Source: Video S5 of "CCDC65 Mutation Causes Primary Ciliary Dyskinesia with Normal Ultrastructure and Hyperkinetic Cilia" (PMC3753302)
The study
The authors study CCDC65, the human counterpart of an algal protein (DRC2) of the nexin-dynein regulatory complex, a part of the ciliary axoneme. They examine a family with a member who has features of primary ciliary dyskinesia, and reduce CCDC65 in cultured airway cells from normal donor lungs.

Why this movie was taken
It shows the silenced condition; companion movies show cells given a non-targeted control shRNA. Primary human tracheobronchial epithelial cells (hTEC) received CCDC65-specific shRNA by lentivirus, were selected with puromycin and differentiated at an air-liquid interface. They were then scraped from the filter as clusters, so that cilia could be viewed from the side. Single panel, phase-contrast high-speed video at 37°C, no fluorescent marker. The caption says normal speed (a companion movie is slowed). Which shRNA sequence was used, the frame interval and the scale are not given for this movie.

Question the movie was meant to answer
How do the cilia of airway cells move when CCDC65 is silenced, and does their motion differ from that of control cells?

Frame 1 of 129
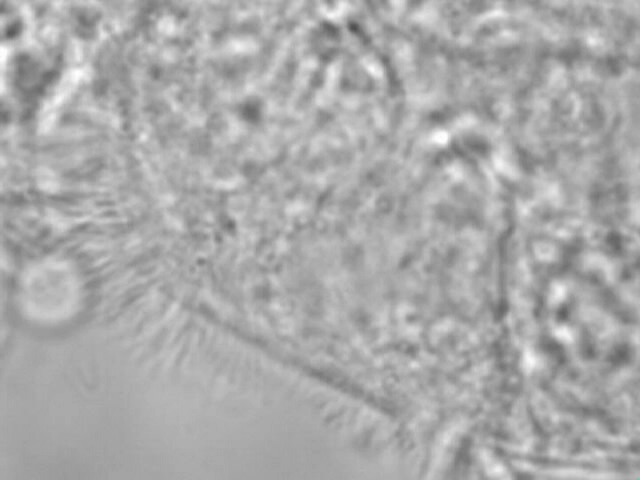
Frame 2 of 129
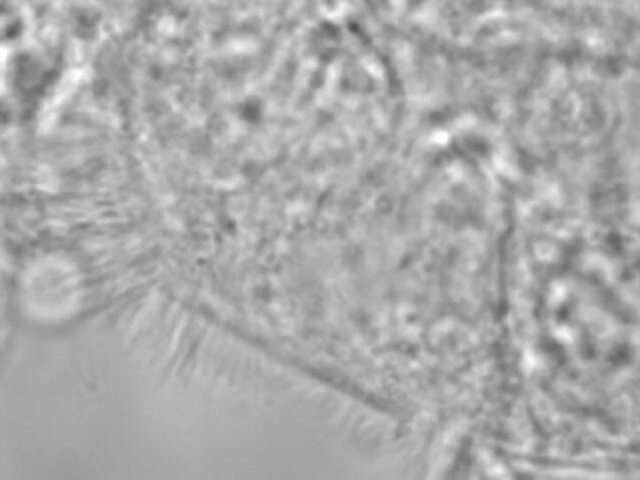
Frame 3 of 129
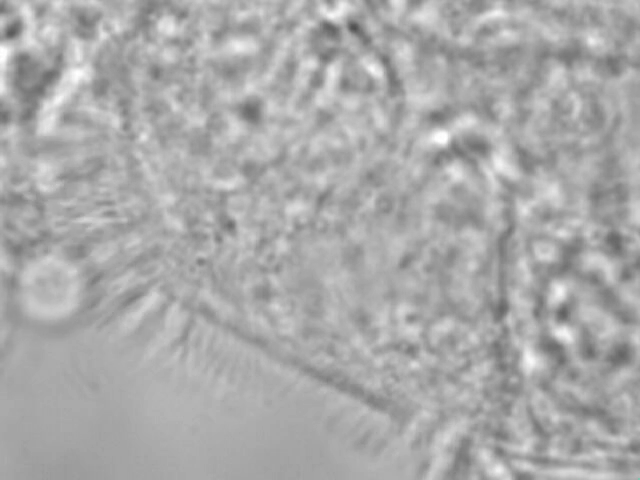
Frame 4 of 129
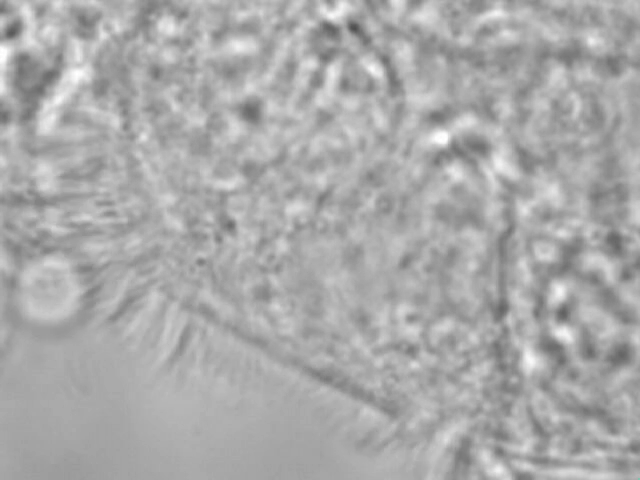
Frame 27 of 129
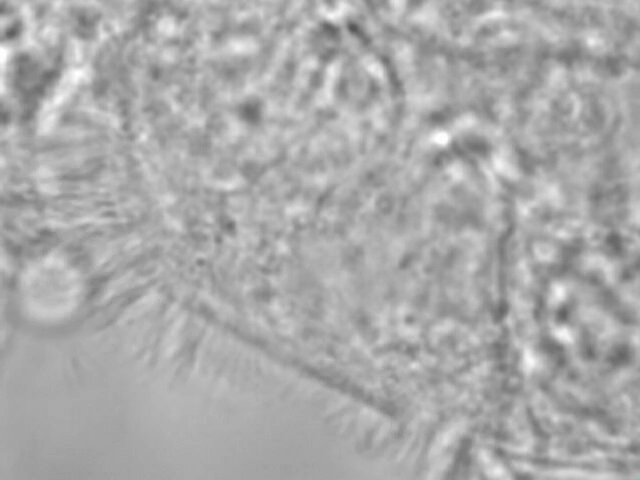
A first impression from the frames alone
A comb of fully built, immotile cilia lies between motile groups on what looks like one continuous apical band. Seen: the fine, evenly spaced shafts keep the same tilt and spacing in every sampled frame, while cilia on both sides change. The dark apical band runs beneath the still and moving cilia without an obvious break. Inference: if both belong to one cell, uneven knockdown between cells cannot explain the mixture. Differences in residual CCDC65 or axoneme age within a cell, local mucus or scraping damage would be needed instead. If a cell border is hidden there, mosaic silencing is the simplest explanation.

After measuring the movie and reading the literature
One still ciliated patch between beating neighbours
In one cluster of airway cells with CCDC65 silenced, one short row of full-length cilia stays still while its neighbours beat about 55 times; whether it is a separate immotile cell or part of a moving cell could not be proved, and mixed still and beating cells are already known.

The first reader saw a row of still shafts between beating groups on a CCDC65-silenced airway cluster and suggested that all might share one cell. The count is one patch, in one cluster, in one field.

The stillness is real. Along the straightened edge, frame-to-frame change falls from about 9-15 grey levels in the left tufts to 0.8-1.1 in the comb, close to empty fluid, then rises to about 3-8 on the right. The still stretch is about 50 pixels, shorter than described. The cilia there are as long as beating ones. They keep their pattern apart from one to two pixels of drift shared with the cell body. Movement under about 0.3 pixel cannot be excluded, and the comb is slightly noisier than the cell body, but beating is excluded. Sampling is not the cause: S6 shows the same field four times more finely, matched frame by frame, and the comb is still there. Neighbours beat about 55 times in S5.

Whether one cell or more is involved is not settled. No membrane was labelled, and a search for a border inside the cell body below the comb's ends found none, though a visible border elsewhere was picked up. The dark apical line is not unbroken as the first reader thought. It has five weak spots along the whole traced edge and two on its straight part, which lie 15 and 3 pixels from the switches in motion. Chance would place spots this near both switches with probability 0.03 to 0.10, depending on how much edge is counted. Left and near-right cilia beat at different steady rates; the far-right rate is unstable. I therefore put one separate immotile cell at about 50%, a mixture within one cell at about 20%, mucus at 15%.

The cause is untested. Knockdown was measured only in bulk and protein was shown only in patient and normal nasal cells. Scraping, an unhealthy or immature cell, mucus and stronger knockdown all fit. One control field shows two beating edges and one blurred cell that cannot be judged, so no link to CCDC65 can be claimed.

The paper describes dyskinetic, fast cilia and mentions no still patches. Mosaics of immotile and beating cells in lentivirus-treated airway clusters were already described for DNAI1, and static with moving cilia in patient samples. What remains is a single example, useful mainly as a caution when beat frequency is averaged over mixed clusters.

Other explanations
1. Still and moving cilia within one cell (residual CCDC65, axoneme age): about 20%. For: no internal border found; small-amplitude motion at s 160-190 adjoins the comb. Against: band interruptions near both ends. Not excluded.
2. Local mucus or matting: about 15%. For: invisible in phase contrast, no washing test. Against: shafts fan out separately, no strand seen.
3. Focal plane or beat along the optical axis: about 10%. Against: shafts hold position and contrast, with signal close to noise.
4. Non-motile protrusions: about 5%. Against: same length as beating cilia.
5. Aliasing, repeated frames or compression: under 1%, by S6 and by beating resolved in the same frames.
Scrape damage, a dying or immature cell and stronger knockdown are alternative causes under the leading explanation, not separable here.

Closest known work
NEAREST: PMC2650261 (passages opened), lentivirus-treated DNAI1-mutant human airway cells: aggregates 'are mosaics composed of cells with immotile cilia and other cells with beating cilia', because about half the cells were not transduced. Same: still and beating cells in one lentivirus-treated cluster. Differs: gene rescue, not silencing. What is left as new is only one unreplicated example in a CCDC65-silenced cluster.
PMC3934921 (passages opened): patient samples with static plus abnormally moving cilia, some fully static after ALI culture. Differs: patients, no silencing, no cell-level map in the passages read.
PMC3602302 (passages opened): same laboratory, LRRC6 shRNA, slowed beating; no mosaic in those passages.
PMC6687623, PMC11274998, PMC4168999 (passages opened): nothing on still patches with CCDC65 loss in those passages.
PMC13177200 (listing only): DRC1 deletion, motile cilia with reduced amplitude.

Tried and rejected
Aliasing rejected by frame matching to S6. Drift explains the comb's slow change. Passive wiggle at the tuft's beat not sustained against the null. My earlier statement that the band has only two interruptions was too strong: five exist, two on the straight part. Search for a border inside the cell body found none. Different frequencies across the patch hold for left and near-right only. A control still cell was sought; the one candidate is too blurred. The zebrafish and patient CCDC65/C21orf59 paper was not returned by search, so its beat description is unchecked.

